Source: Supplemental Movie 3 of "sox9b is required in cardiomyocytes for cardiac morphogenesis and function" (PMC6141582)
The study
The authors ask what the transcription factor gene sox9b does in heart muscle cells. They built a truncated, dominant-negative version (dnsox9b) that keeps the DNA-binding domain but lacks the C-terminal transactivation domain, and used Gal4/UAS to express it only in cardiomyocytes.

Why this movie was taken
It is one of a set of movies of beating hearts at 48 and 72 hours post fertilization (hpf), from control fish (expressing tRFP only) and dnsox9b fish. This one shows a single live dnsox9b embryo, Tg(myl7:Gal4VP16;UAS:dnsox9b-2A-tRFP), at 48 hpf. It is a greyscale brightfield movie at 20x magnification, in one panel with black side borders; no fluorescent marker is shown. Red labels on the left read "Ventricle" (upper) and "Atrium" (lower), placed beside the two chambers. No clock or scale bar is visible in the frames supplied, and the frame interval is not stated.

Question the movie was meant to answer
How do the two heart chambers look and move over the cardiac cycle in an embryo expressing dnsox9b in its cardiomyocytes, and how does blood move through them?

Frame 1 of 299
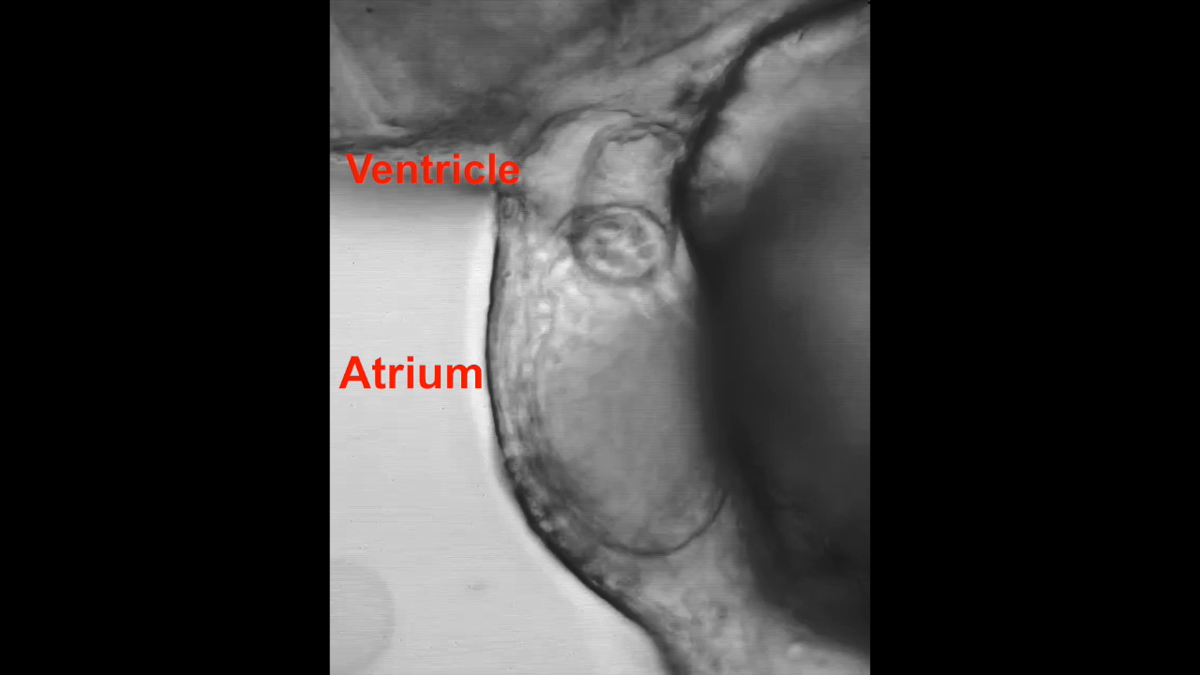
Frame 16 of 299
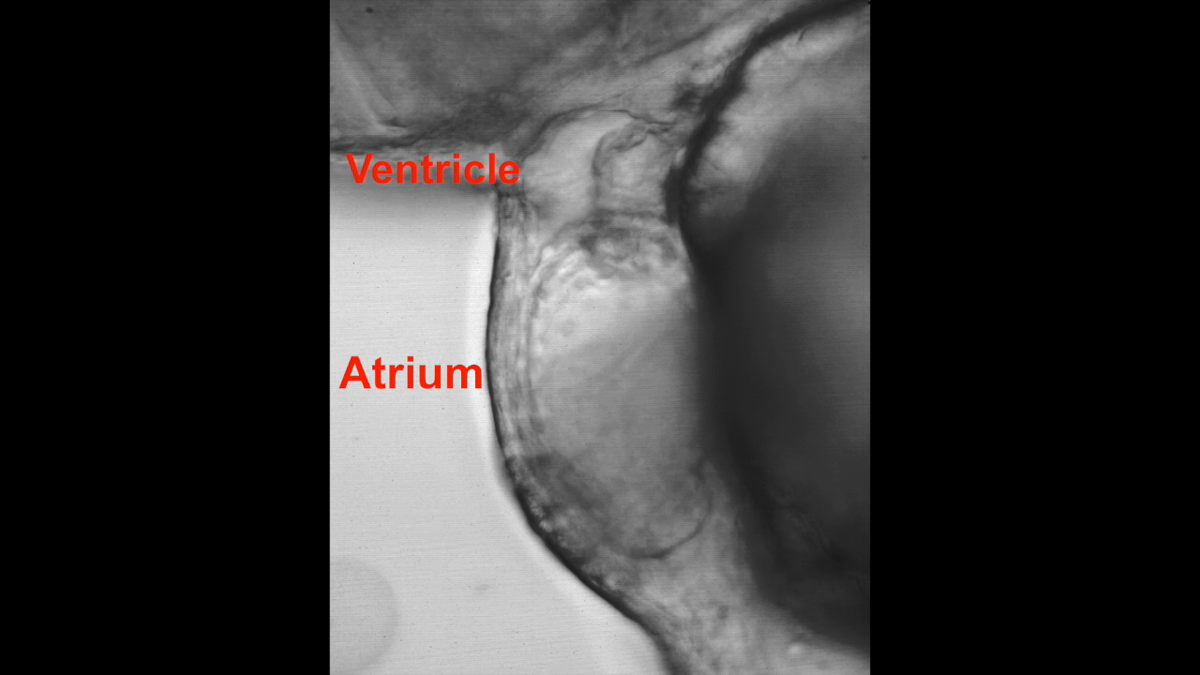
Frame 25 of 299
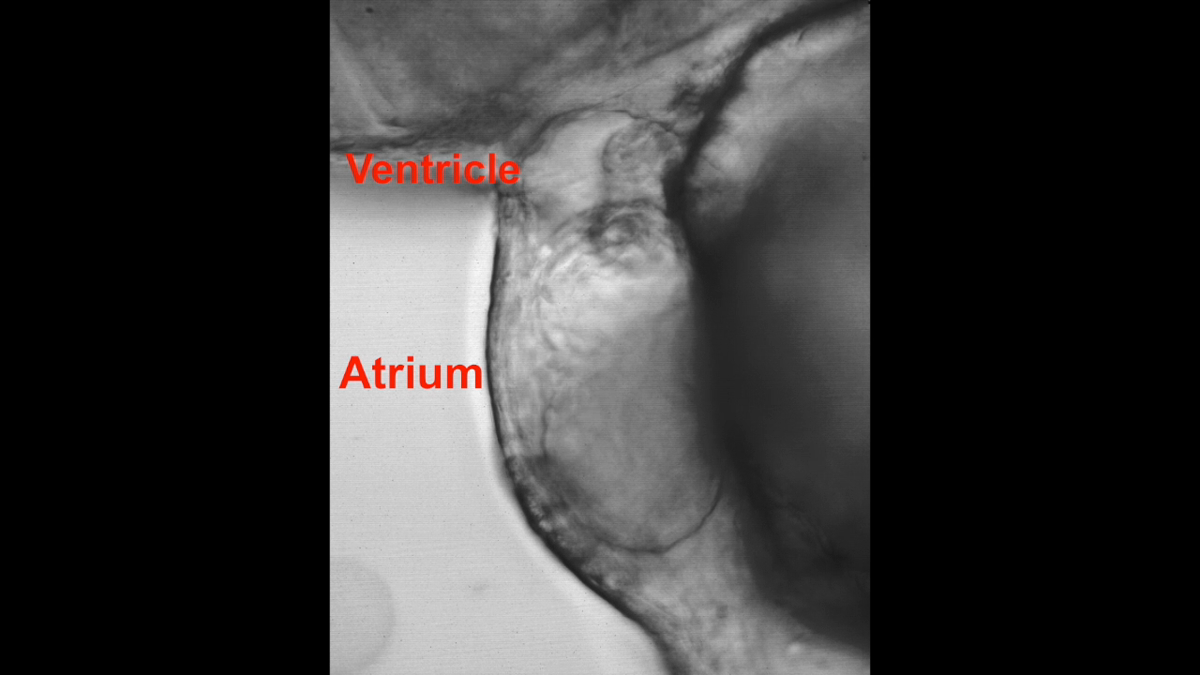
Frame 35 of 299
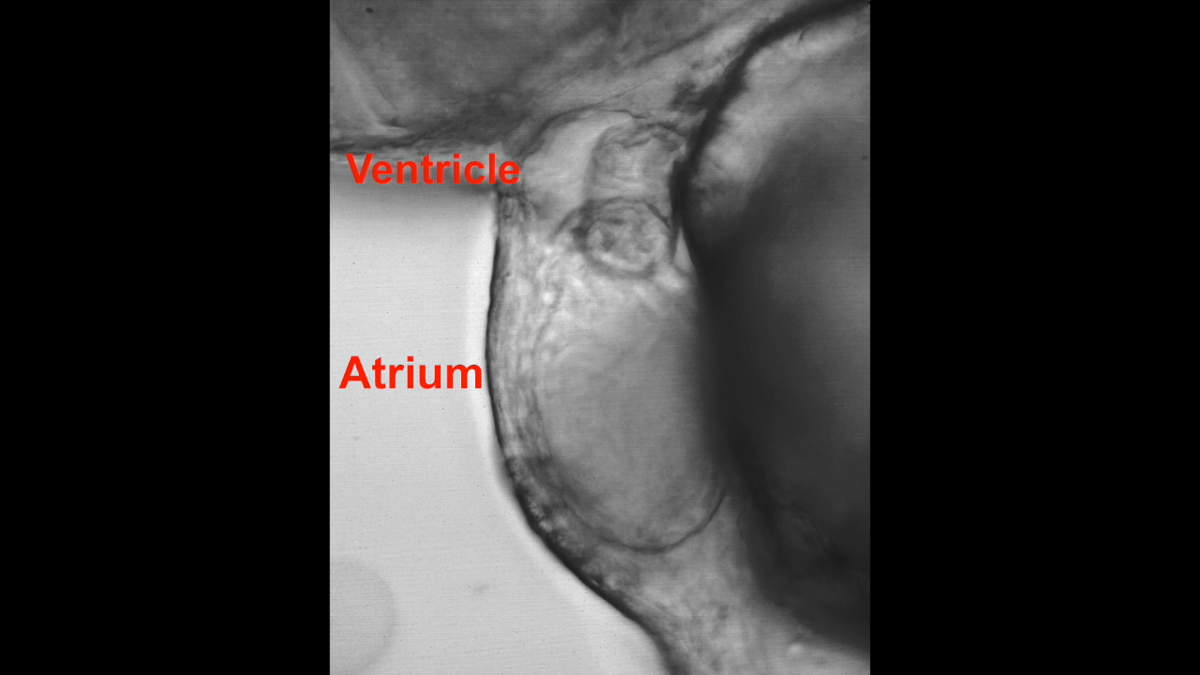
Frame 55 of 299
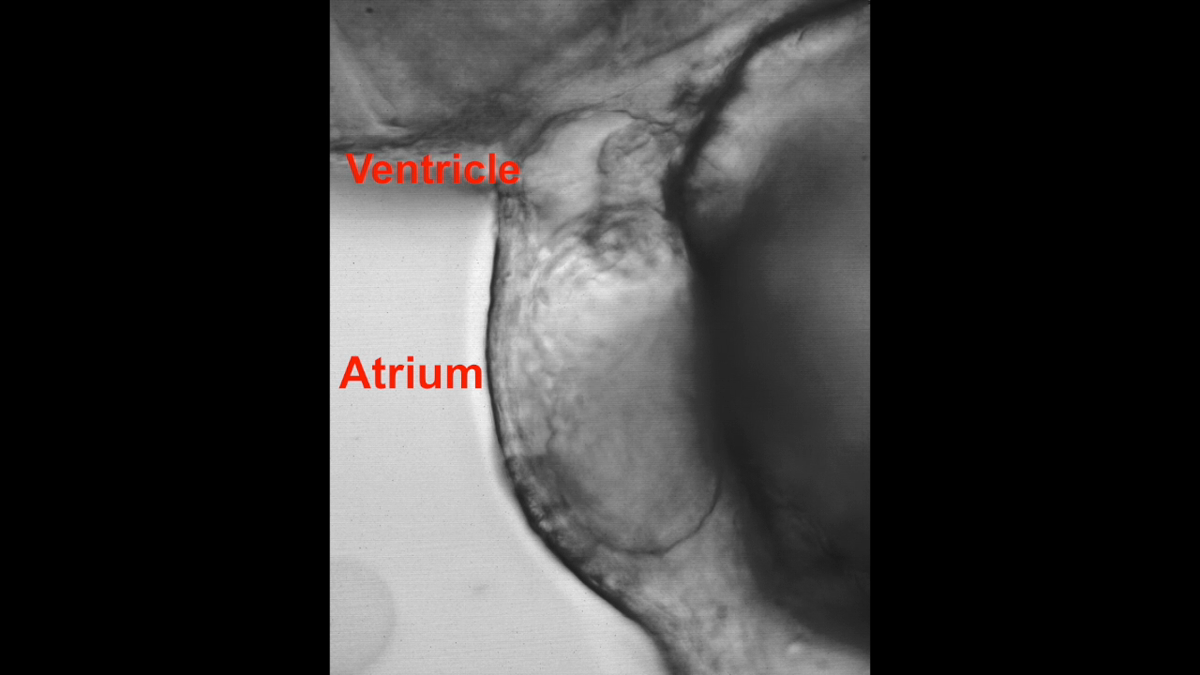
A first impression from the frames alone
Stable 3:2 atrioventricular block with grouped ventricular beats. Frames: the atrial outlet closes on every atrial wave (near 1, 35, 68, 97, 130, 162, 191, 222, 254, 286), but the ventricle reaches its minimum only near 27, 65, 122, 160, 216 and 253. Ventricular intervals therefore alternate about 37-38 and 56-57 frames, and the third atrial beat in each group gets no answer. Three repeats about 94 frames apart make chance misses unlikely. The background does not mention rhythm. Inference: blocking Sox9b targets in muscle could disturb conduction or excitability, but one embryo cannot show this.

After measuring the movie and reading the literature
Sox9b-blocked fish hearts drop ventricular beats
In one two-day-old zebrafish carrying a Sox9b-blocking protein in its heart muscle, the lower heart chamber ignores every third beat of the upper chamber after the delay between them lengthens, and one of three older fish of the same kind ignores a beat too, but the cause is untested.

Two tests that the causal claim needs cannot be run: electrical or calcium recording, and a large blinded sibling comparison. The counts available, 2 of 4 dnsox9b movies against 0 of 2 controls, do not establish a cause.

What is seen is clear. In the 48 hpf dnsox9b embryo the atrium sends a wave from inflow to outlet every 31-33 frames. The ventricle answers two and misses the third: 3 of 9 waves unanswered, with ventricular intervals alternating 38 and 57 frames. The misses are rests. Inward wall speed is at most 0.05 px/frame in 3 of 3 pauses, against 0.74-1.22 in 6 of 6 systoles. A 3.5 px line drift in each pause goes the other way, but flow and the widening ventricular base contradict a beat. The clip is not looped.

The tools add that the delay grows before the miss: about 19 then 25 frames by wall tracking, and 3.6-5.2 frames longer in 3 of 3 pairs by PCA. Both controls vary by 0.8 frames or less with the same method. The missed wave reaches the atrial shoulder as relaxation begins. This is a Wenckebach-like 3:2 block in one embryo. Incomplete recovery of the ventricle or AV canal would explain it; that is inference.

In the other five movies, both controls and two dnsox9b larvae at 72 hpf are 1:1. Movie 4 drops one of 8 scorable waves: delay rises from about 16.5 to 23.3 frames, then a miss, then 6.7. That case is weaker. The rise is uneven, atrial rate changes, the short last delay may be an escape beat, and a weak narrowing sits inside the pause.

The block is not due to a fast atrium, which is slower than the control's. Anaesthesia, temperature and general heart failure remain open as causes.

The paper plots one heart rate per group, shows small ventricles with poor myofibrils, and calls contraction peristaltic-like. I found no statement of dropped beats in the passages or supplement read. If ventricular beats were counted, block could explain part of the lower rate; the counted chamber was not stated there.

AV block is well known in zebrafish, including at 48 hpf in tcf2 mutants; nkx2.5/2.7 knockdown gives undefined arrhythmia; isolated normal adult hearts can block under stress. What is left as new is its presence in dnsox9b movies. Counting both chambers in the original seven-fish sets is the next test.

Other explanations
1. Weak or out-of-focus ventricular beat in each pause: about 5% for the main movie (3 of 3 pauses flat); about 25% for Movie 4's pause, where weak narrowing was measured.
2. Loop or splice: under 1%.
3. Independent ventricular rhythm: about 4% in the main movie, since the phase to the atrium repeats in every pair. An escape beat remains possible for Movie 4's post-pause beat.
4. Electrical conduction normal but contraction fails: about 8%; untestable without calcium or voltage imaging.
5. As cause: anaesthetic, temperature, mounting, or general decline of a failing heart. About 60% together, against about 35% for a more direct dnsox9b effect. Tricaine is stated for imaging, but the heart-movie conditions are not described in the passages read. Movies 4-6 show large pericardial sacs, consistent with sick fish; yet two of those three are 1:1.
6. Disordered myofibrils and few ventricular cells in dnsox9b hearts (Fig. 2), or lower nkx2.5/nkx2.7, as the route: plausible, untested.

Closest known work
Nearest: PMC8779270 (opened, passages), review of zebrafish arrhythmia models. AV block at 48 hpf in hobgoblin/tcf2 mutants, 2:1 block with kcnh6a loss or hERG blockers, skipped ventricular beats in tmem161b mutants, AV block by light-driven inhibition at the AV canal. Same: atrium beats, ventricle misses. Left as new: the event in dnsox9b embryos, with lengthening delay, in 2 of 4 movies.
PMC2626283 (opened, passages): nkx2.5/nkx2.7 knockdown gives small ventricle, large atrium and arrhythmia, type undefined, data not shown. Same likely pathway; no AV ratio.
PMC10969970 (opened, passages): popdc1 adult hearts 2:1 block in 60.5%, and in 20% of wild-type hearts under pacing or isoproterenol, so block alone does not prove a gene effect.
PMC9389736 (opened, passages): sema3fb chamber size; nothing on AV block in the passages returned.
PMC6141582 (source): lower heart rate only.
Not opened, seen in searches: PMC6243390 (terfenadine AV block), PMC10185342, PMC8533351. Searches for Sox9 with arrhythmia or conduction showed no such report in the titles and openings returned.

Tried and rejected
Looped or duplicated footage: rejected. Hidden beat in the main movie's pauses: rejected. Fast atrium as cause: rejected. Delay lengthening as measurement scatter: tested on both controls with the same method and rejected. Atrial shoulder as clock: not used for delay, since filling distorts it (intervals 26-38). First cross-movie delay test mixed contraction and relaxation events in the main movie; rerun with both signs. Movie 6 as a third case: rejected; its delay varies 1.9-6.4 frames with an uneven clock, but 10 of 10 waves are answered. Movie 4's possible first pause (frames 1-40): not counted, since its start is cut off.

